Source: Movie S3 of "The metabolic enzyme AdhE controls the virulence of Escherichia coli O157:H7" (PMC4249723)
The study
The authors delete adhE, which encodes a bi-functional acetaldehyde-CoA and alcohol dehydrogenase, from a Shiga toxin-negative enterohaemorrhagic E. coli O157:H7 strain (TUV93-0), and compare the mutant with its wild-type parent in virulence factor expression, motility and interaction with host cells.

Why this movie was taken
It is part of the motility tests. Bacteria were grown in tryptone broth at 30°C, conditions that normally promote motility, and labelled with AlexaFluor 488 dye esters to show the flagellar filaments on the cell surface. Live cells were filmed in real time on a Zeiss Axioimager fluorescence microscope. Single panel, greyscale; brighter means more dye. This file is probably the adhE deletion mutant; the file has no descriptive caption, so the genotype is inferred from file order and the frames. No clock or scale bar is visible in the frames supplied; the frame interval is not stated.

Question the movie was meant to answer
How are the flagellar filaments arranged on the cell, and how do the filaments and the cell body behave over time?

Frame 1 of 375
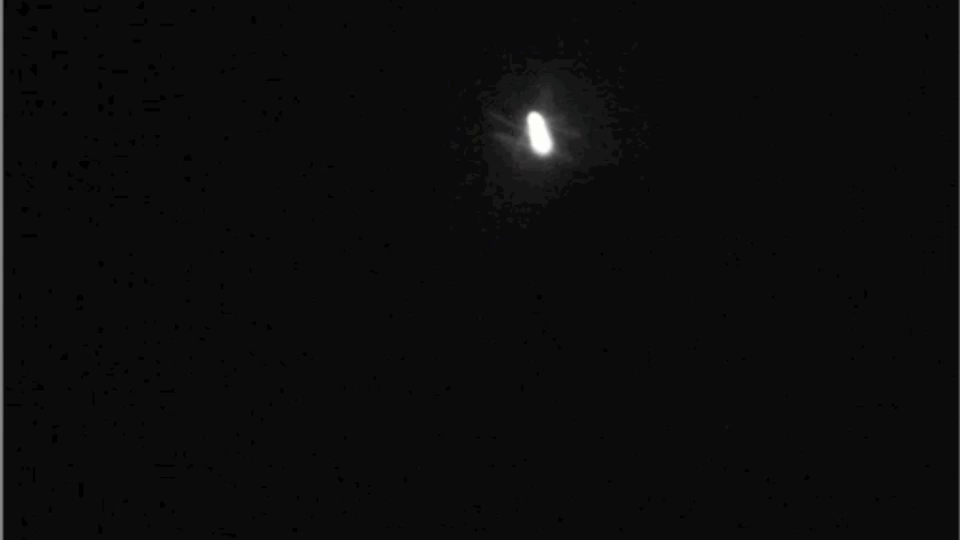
This is a single E. coli O157:H7 cell, whose swimming depends on flagella: helical flagellin filaments, each joined by a flexible hook to a rotary motor in the envelope. In E. coli generally, proton flow drives these motors. When they turn counter-clockwise, the filaments wrap into a bundle that pushes the cell forward; when CheY-P switches some to clockwise, those filaments leave the bundle and the cell tumbles. The dye ester bonds to exposed amines, so it marks assembled filaments but also other surface proteins, which explains why the body far outshines its thin flagella.

The cell does carry assembled filaments, so flagellin has been made and exported. Faint filaments project from both flanks of the rod, roughly a body length or less as far as they can be traced, and a broad, blurred plume extends from beside one pole. The plume could be one filament out of focus or a loose group of them. This spread around the rod fits the peritrichous arrangement. The flank filaments splay apart instead of joining the plume, so the cell does not look set for a run. One frame cannot separate a tumble, stalled or unpowered motors, or filaments stuck to the glass. The coming frames test this: working motors should make filaments sweep, gather or turn the body, while a passive cell, perhaps one affected by adhE loss, would only drift and jiggle with its filaments still splayed.

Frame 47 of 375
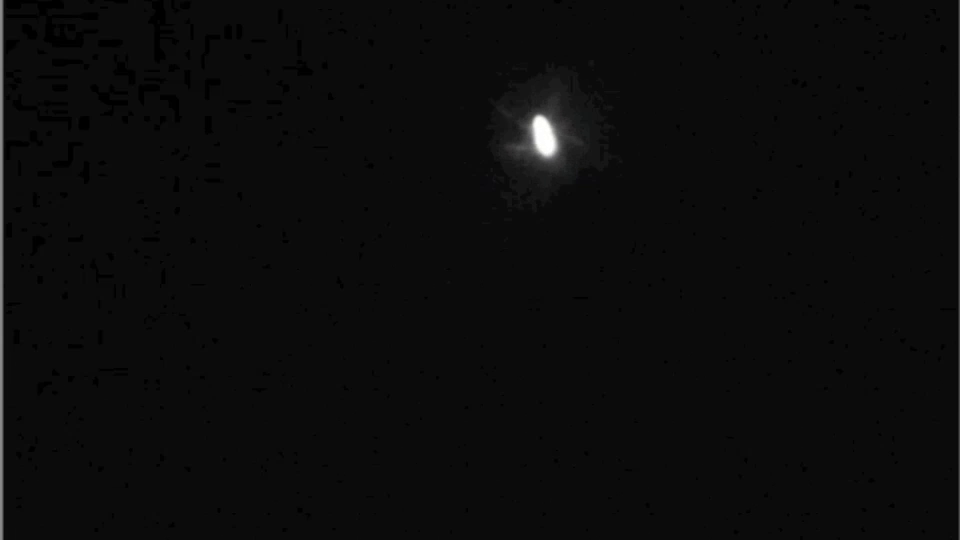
The cell is not swimming: its filaments stay apart and produce no net thrust. Over these 46 frames the body shifts by only about an eighth of its length. Its long axis rocks through about 12 degrees and ends at almost its starting heading, with no run and no tumble-like reorientation.

The filaments are not rigidly fixed, however. On one flank, the two that started nearly parallel diverge early in the interval: the lower one swings by 10 to 25 degrees toward the nearer pole, while the upper one turns several degrees the other way. The plume beside the other pole leans several degrees away from that flank, and the filament on the opposite flank changes angle from image to image. Their outer parts are therefore probably not glued to the glass. Because the body's heading ends unchanged, these filaments must pivot at their bases, probably at the flexible hooks, moved by thermal motion, weak flow or slow motor turning. Fully powered E. coli filaments turn at around a hundred revolutions per second (PMC7522084) and, in counter-clockwise rotation, would tend to bundle and push the cell. Idle or very slow motors therefore look more likely than a tumble, although dye or light damage could stop motors as readily as adhE loss.

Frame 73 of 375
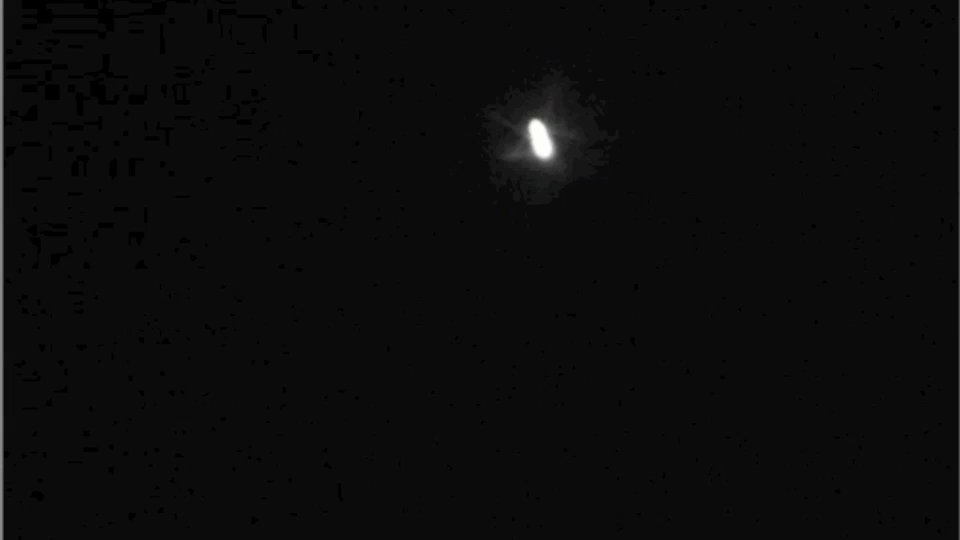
The cell still gains no propulsion. Its body shifts by only about a tenth of its length, and its long axis rocks by about 10 degrees before returning close to its earlier heading. That back-and-forth is what thermal jostling would give, whereas a run would carry the cell steadily along its axis.

The filaments remain separate but mobile. On the flank with two filaments, the lower one tilts slightly further toward the nearer pole and its signal has broadened into a wedge. This could be a second filament crossing it, or one filament sweeping during the exposure, so slow motor rotation is not excluded. The filament on the opposite flank wavers and is weak by the end, probably by tipping out of focus rather than being lost. The plume beside the other pole persists, still broad but in the same place, so at least one filament probably arises there and lies out of the focal plane. The cell thus seems to lack coordinated rotation rather than filaments, although this cannot yet be tied to adhE loss.

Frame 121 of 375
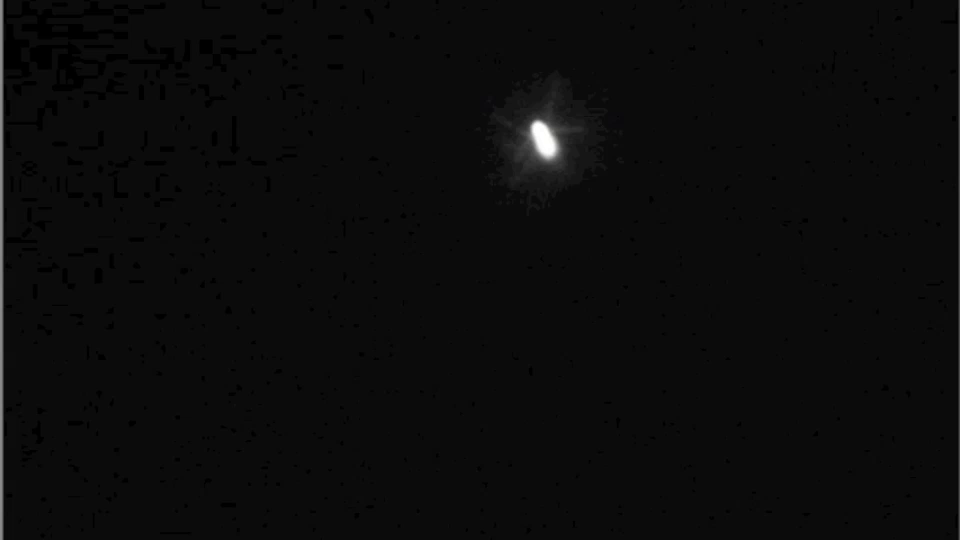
The cell still fails to turn its filaments into propulsion: its body stays essentially in place while its long axis rocks through about 20 degrees, ending only about 6 degrees from where it began. This reversal again fits Brownian rotation better than a run or a tumble, though weak, uncoordinated motor torque could add to it.

The main change is on the paired flank, where the lower wedge opens into two streaks. One stays short and keeps its place on the flank; the other swings about 30 degrees toward the nearer pole, with one brief return on the way, and is faint by the end. Two filaments that had overlapped are the simplest explanation. The moving one turns far more than the body's net change, so it probably pivots at its own base.

The filament on the opposite flank is distinct again, so its earlier fading was loss of focus, not shedding. The plume beside the other pole narrows somewhat and persists. That makes about five filaments likely, spread around the rod. None of them gathers into a bundle, so idle or poorly powered motors remain the favoured explanation; the cause, including adhE loss, stays open.

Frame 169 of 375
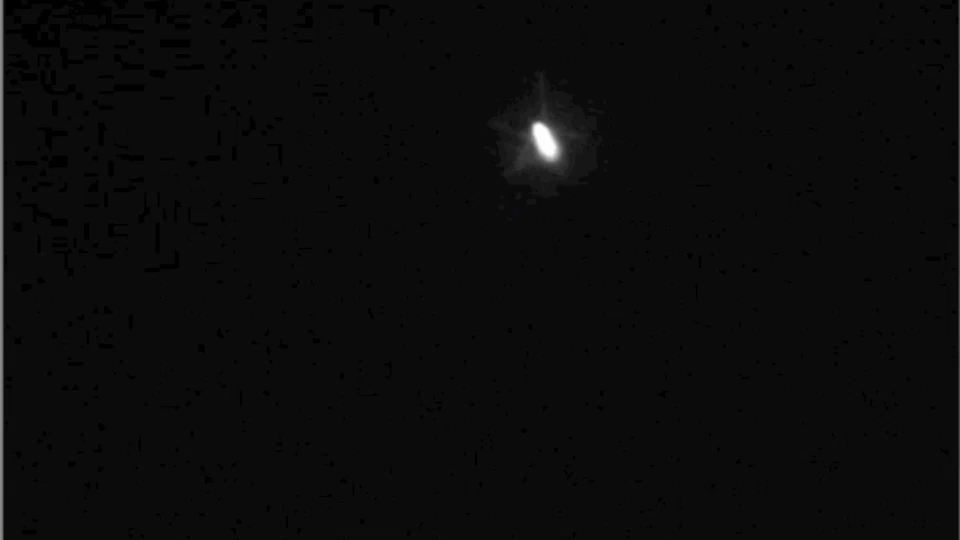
The cell still generates no net thrust, with its body rocking through about 15 degrees before ending almost at its starting place and heading. This continues to fit thermal jostling.

The filament beside the pole comes into clearer focus, narrowing from a plume to a thin streak, and can now be traced for about a body length. It gradually swings 15 to 20 degrees toward the paired flank, with some wavering. Because the body ends with almost no net turn, this filament moves separately, probably pivoting at its flexible hook. On the paired flank, the filament that had separated toward the far pole swings back by 20 degrees or more and merges again with the shorter one beside it. The renewed broad wedge is therefore probably the two filaments overlapping, not one sweeping during the exposure.

The filaments still point in different directions and do not bundle. Their fairly straight look says little about rotation, because fast spin about a filament's own axis could blur its helix into a straight streak. The lack of propulsion is the better evidence for idle or weakly driven motors.

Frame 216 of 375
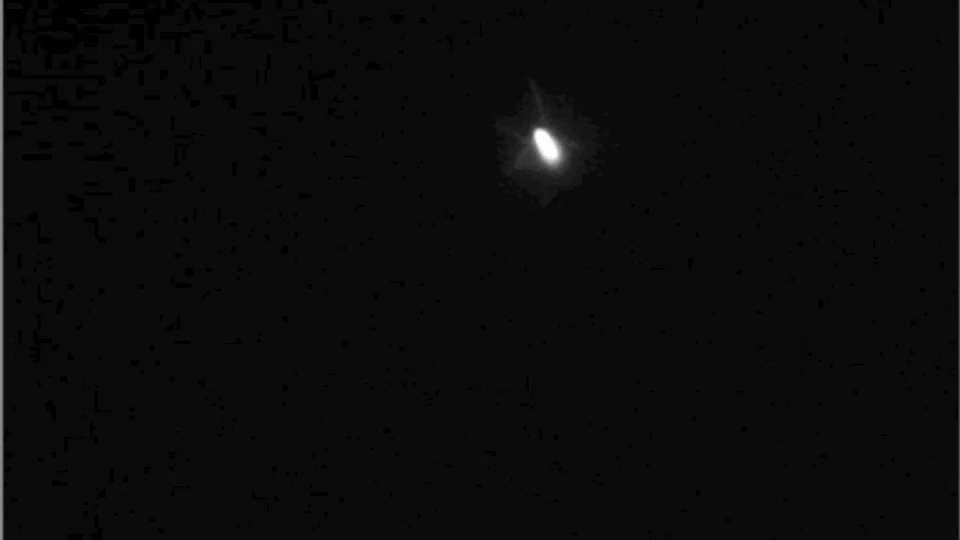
The cell still has no effective propulsion. Its body creeps about a tenth of its length, roughly along its own axis and away from the pole that carries the traced filament. A filament pushing from behind would move it in that direction, but the shift is no larger than earlier jostling, so drift explains it equally well.

That polar filament swings about 10 degrees further toward the paired flank, nearly all of it early in the interval, then wavers only a few degrees. Because the body's heading barely changes, the filament again pivots on its own, probably at its hook. It now lies closer to the cell's long axis and looks slightly bent, yet no other filament joins it. The upper filament of the pair also moves by itself: it swings nearly 10 degrees away from the polar filament, then comes back as the body turns slightly the other way. The broad lower wedge persists, while the opposite filament sharpens and then fades, consistent with changing focus. Filaments this free to pivot that still do not bundle favour weak or absent motor rotation, whatever its cause.

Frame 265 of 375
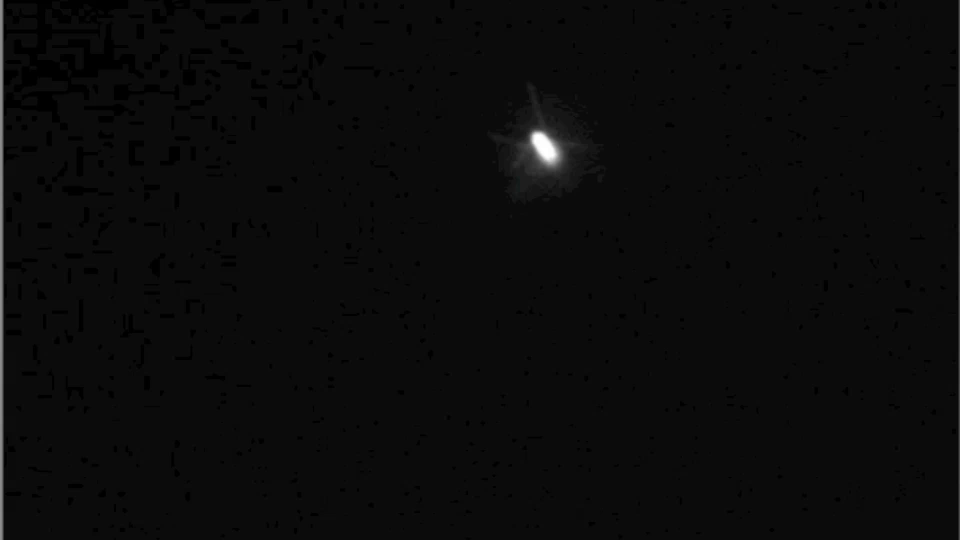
The cell still produces no thrust. Its body stays within a small fraction of its length of where it was, while its long axis turns by about 10 degrees early on and then swings partly back. This is the same reversing, thermal-looking motion as before.

The largest change is again on the paired flank. Around the middle of the interval, the lower wedge splits: its longer filament swings about 25 degrees toward the far pole within a few images, while the short one stays where it was. The body turns only a few degrees in this time, and by the end in the opposite sense, so this filament is not being carried. It pivots at its base, perhaps by slow turning of its motor or a bend at the hook. The wedge thins because its two filaments have separated.

The upper filament turns about 10 degrees in the same sense as the body's early turn, so the body may have carried it round. The polar filament barely changes direction, which is easier if its hook bends freely, and the opposite filament becomes traceable again. The upper filament now looks gently curved toward its tip, which could be part of a helix that is stationary or turning slowly, but the signal is too faint to settle this. The filaments remain splayed around the rod, so weak or idle motors remain likely, with no evidence yet of why.

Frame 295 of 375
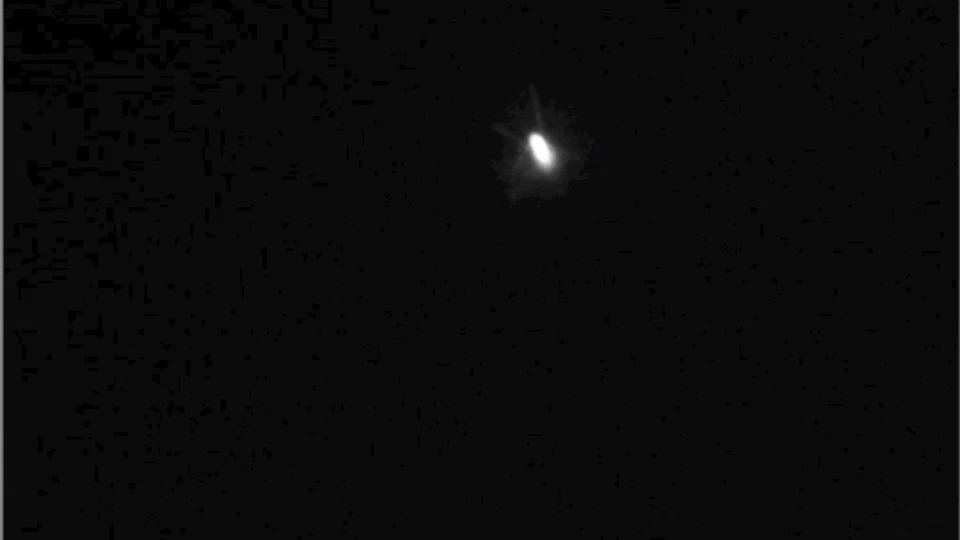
The cell turns slightly without swimming, and its filaments do not all turn with it. Its long axis rotates by roughly 8 degrees, while the body shifts by only about a tenth of its length. The upper filament of the pair turns the same way but about twice as far, mostly in one quick step partway through the interval. The polar filament first leans slightly toward the paired flank, then eases back, ending only a few degrees turned. The longer lower filament keeps its direction.

The gap between the upper and lower filaments therefore widens, and the gap between the upper and polar filaments narrows by about 10 degrees. Whole-cell rotation can explain only part of the upper filament's turn; the rest is probably pivoting at its own base, by thermal flexing, a small motor torque or weak flow.

The narrowing does not lead to a bundle, since the upper and polar filaments remain more than 50 degrees apart. The opposite filament is traceable early and very faint later, again probably tipping out of focus. With no bundle and no forward travel, weak or idle motors remain likely, but these small turns cannot reveal their cause.

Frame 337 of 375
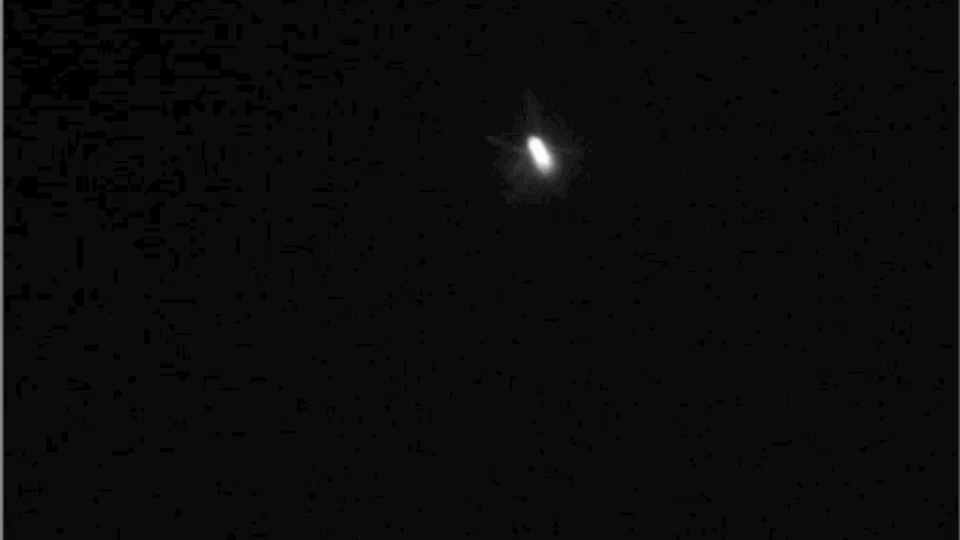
The cell still produces no thrust. Its body shifts by less than about a tenth of its length and its heading dips by only about 4 to 6 degrees before returning, so the larger filament movements here are not the whole cell turning.

The polar filament swings roughly 15 degrees away from the paired flank by mid-interval, then returns close to its starting angle. This reversal over a nearly steady body fits a passive filament pivoting on its flexible hook under thermal buffeting, though slow or intermittent motor torque could add to it. By the end its outer part is broader, probably from tilting out of focus or moving during the exposure. The upper filament of the pair wavers and ends about 10 degrees closer to the lower flank, so it and the polar filament do not draw together. The short and long lower filaments hold their places and stay separate. The opposite filament becomes traceable again, another sign that filaments are retained. Weak or idle motors remain the likeliest reading, cause unknown.

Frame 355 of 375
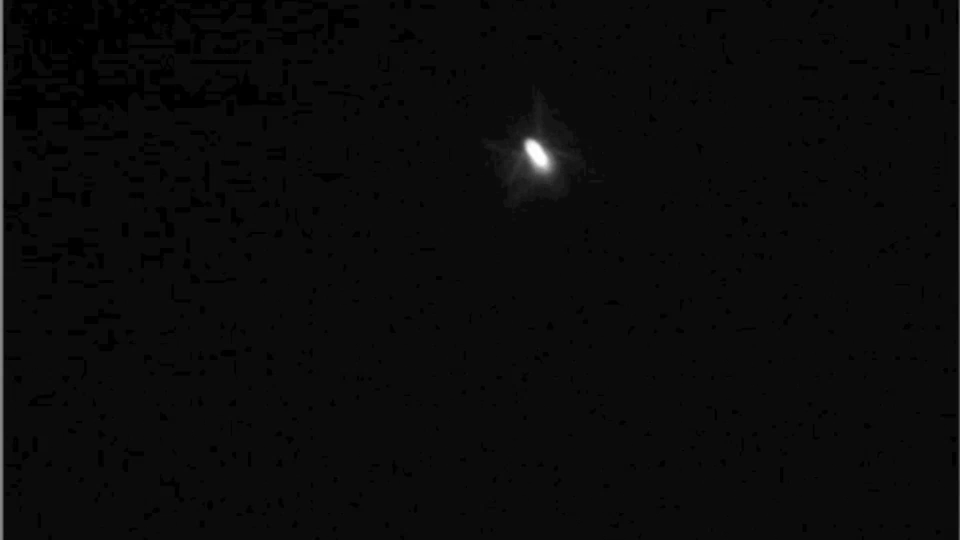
The cell still makes no headway, but body and polar filament now turn in opposite senses. The body's pole beside that filament swings toward the paired flank, rotating the long axis by 7 to 10 degrees, while the polar filament moves about 15 degrees away from that flank and then eases slightly back. The filament is therefore not simply carried by the body: it pivots at its base, probably at the hook. With no outside torque, bending that joint would turn filament and body oppositely, so thermal flexing could do this, though a swing this large leaves room for slow or intermittent motor torque.

The upper filament of the pair, in contrast, turns about 5 degrees in the same sense as the body and may simply be carried. The polar filament also narrows from a wedge to a thinner streak, again suggesting a change of focus or speed rather than structure. The lower filaments keep their places, and the opposite filament appears tilted toward the far pole. The filaments remain attached and splayed, without bundling, so weak or idle motors still fit best, cause unknown.

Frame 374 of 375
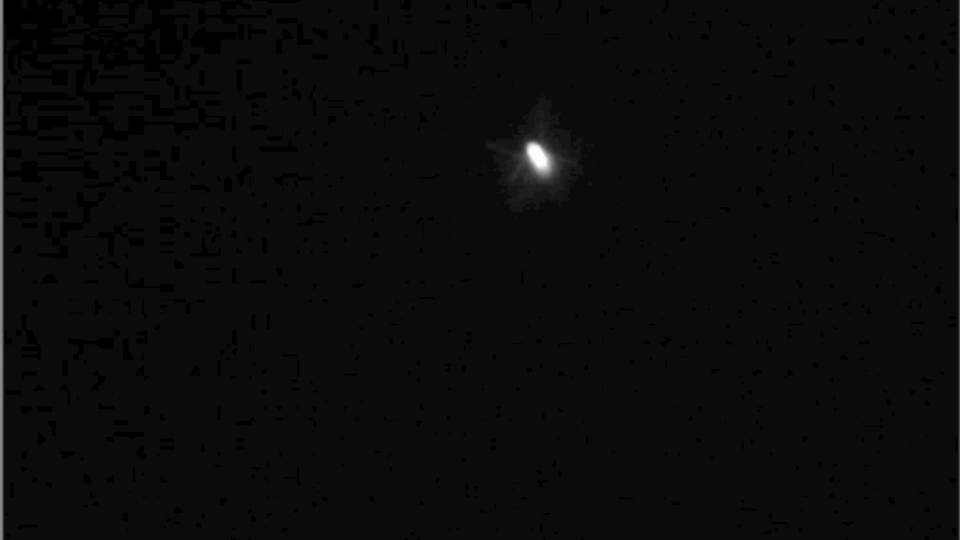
The cell ends the movie still without effective propulsion: its body moves less than a tenth of its length, roughly away from the pole carrying the traced filament, and its long axis turns back by a few degrees. The shift is no larger than earlier jostling, so it is weak evidence for thrust.

The polar filament leans, at most, a few degrees further from the paired flank and fades into a broad haze, probably by tipping out of focus or moving during the exposure, while the upper paired filament wavers but ends near its starting direction. The short and long lower filaments are still traceable, and the opposite filament faintly so. The cell therefore keeps its splayed, peritrichous set without forming a bundle.

Across the movie, then, this cell has assembled flagella whose filaments pivot but do not work together to swim. Idle or weakly driven motors fit best. The dye signal has also dropped by about half since the start, mostly probably by bleaching, so the cell has taken a substantial dose of excitation light. Tying the lack of swimming to adhE loss would need the wild type filmed under the same conditions, since labelling or light damage could stop motors too.

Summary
E. coli swims when rotary motors, normally driven by proton flow, spin helical flagellin filaments through flexible hooks and counter-clockwise rotation gathers them into a bundle. This cell has probably five or more assembled filaments: one beside a pole, one on one flank and three on the other. They never visibly bundle. The polar filament is present from frame 1 as a blurred plume, then sharpens and swings toward the paired flank between frames 121 and 216. What first looks like one lower filament on the paired flank is probably two: one stays in place, while the other swings about 30 degrees away (frames 73-121), returns (121-169), and separates again at about frames 239-250. The upper filament pivots by 10 to 15 degrees at a time, including a quick step at frames 280-284 that exceeds the body's turn. At 337-355 the polar filament turns oppositely to the body. Faded filaments usually return, suggesting changing focus rather than shedding.

Single intervals understated the net motion: by frame 374 the body has moved roughly half a body length and turned about 15 degrees, with reversing rocks of 10 to 20 degrees on the way. This slow creep is not a run. Idle or weakly driven motors fit best. Real time was not given.

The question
The movie answers this partly. Filament arrangement is fairly clear: separate filaments project from both flanks and beside one pole, fitting a peritrichous pattern (frames 1, 121, 216 and 374). Haze hides their bases, and the pole away from the traced filament stays softer-edged, so the rod is probably tilted and some filaments may be missed. Over time, filaments pivot largely independently of the body, which rocks and creeps without a run or tumble. The movie does not show whether motors turn, because fast spin could blur a helix into a straight streak. Nor can one cell of inferred genotype show that adhE loss causes this behaviour. A companion movie labelled as red fluorescent wild type shows cells travelling several body lengths along smooth paths in different directions, but without this dye label, so it is not a matched control.

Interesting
First, the creep initially follows the body axis, away from the polar filament (frames 1-216), then veers sideways (216-374). Weak early thrust is possible, but the sideways turn favours flow or stage drift (moderate confidence). Drift is realistic here: in the companion dye movie, an in-focus cell and a second, out-of-focus cell move in the same direction at broadly similar speed. Tracking beads or dead cells in the same field would test this.

Second, filaments pivot more than a soft hook alone easily allows. From the published length and relaxed stiffness of the E. coli hook (PMC9133114), thermal bending should be only about 4 to 5 degrees root mean square in one plane, by a simple elastic estimate. Reversals of about 15 degrees are near what that permits, but swings of 25 to 35 degrees suggest slow turning about the motor, flow, or projection of a tilted filament (low confidence). High-speed imaging before and after a protonophore would separate these: passive pivoting should persist, while powered motion should stop.

Third, filaments look straight or gently curved rather than clearly helical (frame 216 is clearest). Normal E. coli helices have a radius of only about 0.2 micrometres (PMC7522084), so limited resolution could hide them; blurred rotation or an altered shape that propels poorly are alternatives (low confidence). Short-exposure imaging or electron microscopy of mutant, wild-type and complemented cells would test shape. The dye signal falls by about half during filming, so unlabelled swimming assays and dimmer light should check for labelling or light damage.

